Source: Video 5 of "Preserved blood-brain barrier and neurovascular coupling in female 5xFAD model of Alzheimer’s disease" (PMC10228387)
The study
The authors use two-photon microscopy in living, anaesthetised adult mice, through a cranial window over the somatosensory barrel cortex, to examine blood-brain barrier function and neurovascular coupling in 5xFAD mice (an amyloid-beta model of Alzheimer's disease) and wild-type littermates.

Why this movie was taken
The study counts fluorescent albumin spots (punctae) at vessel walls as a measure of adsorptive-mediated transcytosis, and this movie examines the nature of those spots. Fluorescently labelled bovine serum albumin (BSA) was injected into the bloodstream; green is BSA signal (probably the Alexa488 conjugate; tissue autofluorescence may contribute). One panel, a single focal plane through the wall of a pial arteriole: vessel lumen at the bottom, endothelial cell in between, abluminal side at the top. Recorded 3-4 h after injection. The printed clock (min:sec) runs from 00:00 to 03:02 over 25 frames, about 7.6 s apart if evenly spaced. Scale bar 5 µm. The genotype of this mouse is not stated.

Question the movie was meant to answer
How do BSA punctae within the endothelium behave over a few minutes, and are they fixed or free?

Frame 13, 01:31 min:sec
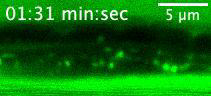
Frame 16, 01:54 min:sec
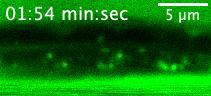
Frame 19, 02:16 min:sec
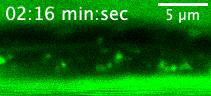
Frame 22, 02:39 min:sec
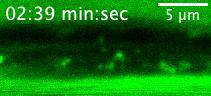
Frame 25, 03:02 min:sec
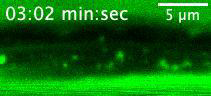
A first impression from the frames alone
Streak, reversing carrier and late-separating punctum share one depth in the wall, as if several BSA moves used one longitudinal track. Frames: the wall-parallel streak at 01:31, the carrier that advances from 01:38 to 02:09 and retreats to 02:32, and the punctum that separates at 02:47 and holds to 03:02 all lie at nearly the same depth, roughly 0.7-0.8 µm abluminal to the stationary medium punctum. Movement is almost all along the wall. Knowledge: endosomes reverse on microtubules when opposing motors alternate. Inference: albumin carriers may follow a long-lived longitudinal track with little radial component, so much endothelial BSA motion would be sorting or positioning rather than crossing. Transcytosis is usually pictured as a short radial trip, which makes long, reversing, wall-parallel runs in vivo worth a second look. Identity between scans is not secured.

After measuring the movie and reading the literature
Albumin spots shuttle back and forth along wall
In one movie of a living mouse brain artery wall, two of ten trackable albumin spots in the stable half ran more than a micrometre along the vessel and turned back with no measurable movement across the wall, but a single shared track and its cause were not shown.

Albumin taken up by brain endothelium is usually pictured crossing the cell on a short radial path. The first reader saw a streak, a reversing carrier and a late-separating spot in an arteriole wall and proposed one shared longitudinal track. The deciding tests, faster volume imaging and microtubule loss, cannot be run on this file.

The events are real. In the stable half of the movie, 3 of 10 tracks range over 1 µm along the wall, 2 of them reverse, and none ranges over 0.6 µm across it. The carrier goes 1.8 µm forward and 0.9 µm back while its position across the wall changes no more than noise. The streak one frame earlier carries nearly the same light, so it is probably the same object arriving at about 0.4 µm/s. Neighbours stay nearly still.

This is not general. In the first half, when the wall tilts, none of 13 tracks runs over 1 µm along the wall and 3 move over 0.6 µm across it.

The common depth is only partly right. From the lumen edge, the streak lies at 2.54 µm, the carrier at 2.34 and the late spot at 1.83-2.07. Yet a line tilted along the carrier's own path predicts the late spot in three of four frames; adding the streak, it fails in three of four. A tilted shared track is neither shown nor excluded. The late spot looks more like an arrival than a fragment, since its neighbour kept its light at separation, although that neighbour dims afterwards. It may be the returning carrier.

A second reversing particle, about 10 µm away, lies about 0.8-1.3 µm off either extrapolated line, so reversing runs are not confined to one straight lane. Video 4 shows one spot travelling about 13 µm along another wall and partly back.

The two runs are strongly elongated along the wall, but neither shows significant persistence (p 0.08, 0.06). Anisotropic diffusion along a flat cell remains possible, and a single plane favours motion within it. Motors and microtubules are inference.

The paper already says punctae move substantially along the barrier interface, without tracking them. Axis-aligned, non-diffusive movement of liposomes in brain endothelium is published for capillaries and venules, and carriers of similar speed are known in cultured endothelium. What is left is modest: two reversing, wall-parallel albumin runs in one arteriole.

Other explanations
1. One long-lived local track used by streak, carrier and late punctum: about 20%. For: streak and carrier agree within about 0.2 µm; a brief spot at about the same depth recurs at x 10 in f19; the carrier's own tilted line fits the late punctum in f23-25. Against: the streak-plus-carrier line misses it in f22-24; unequal lumen depth; at most two independent objects. A single track for all movers in the stretch: under 5%, because of the second reversing particle.
2. Anisotropic or confined diffusion in a flat cell: about 30% for the two reversing runs. For: persistence p 0.08 and 0.06. Against: simple thickness confinement is unlikely, since steps are far shorter than the roughly 3 µm wall zone yet strongly elongated. Anisotropic diffusion is not excluded.
3. Out-of-plane selection: a single plane shows only motion within it; the carrier's fading fits leaving focus. A contributing bias. Image depth may also mix with circumferential position.
4. Drift or wall motion: under 5% for f13-25.
5. Late punctum is the returning carrier: open, about 35%. Last fit f21 at x 44.7, first fit f22 at x 67, a hop of about 2.4 µm. Against: extra light may already be on the medium punctum in f21.
6. Late punctum is a fragment of the medium punctum: not supported at separation, since the medium punctum kept 3898 and 3635 (f22, f23) against about 3000-4000 before while the total roughly doubled. But its flux then falls to 2708 and 1995 (f24, f25), and totals scatter, so it is not excluded.

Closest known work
Nearest: PMC8257611 (opened). Same: in vivo two-photon tracking of cargo inside brain endothelium, motion projected on the vessel axis, MSD inconsistent with simple diffusion and read as coordinated intracellular trafficking. Differs: TfR-targeted liposomes; capillaries and venules only (none at arterioles); 30 s frames; directional component absent in pial vessels.
PMC10445748 (opened): tubular FcRn carriers into which albumin is sorted, about 0.43 µm/s; cultured human cells, moving toward the cell edge.
PMC6877292 (opened): same albumin punctae assay in brain vessels; counts only in the passages read.
PMC7695481 (opened): syndapin-2 tubules shuttling cargo across brain endothelium, the radial picture.
PMC9452499 (abstract only): most organelles move bidirectionally on microtubules.
Left as new: two reversing wall-parallel runs of albumin carriers in one pial arteriole in vivo, at two wall positions.

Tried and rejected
Whole-wall drift as the cause (rejected for f13-25). Rejecting a shared track from lumen depth alone: withdrawn after the tilt test, because the carrier's own line fits the late punctum in f23-25. Linking all spots to compare mobility by depth: deeper bins had more large steps, but background blobs contaminate the links, so no depth-specific claim. First wide-Gaussian fits hit their bounds and were replaced. A fission test by simple aperture was spoiled because the late punctum lies in its background columns; two-Gaussian fits were used. The large-vessel kymograph of Video 4 was too dim to use. The 1 µm and 0.6 µm cut-offs of the census were chosen after seeing the tracks.

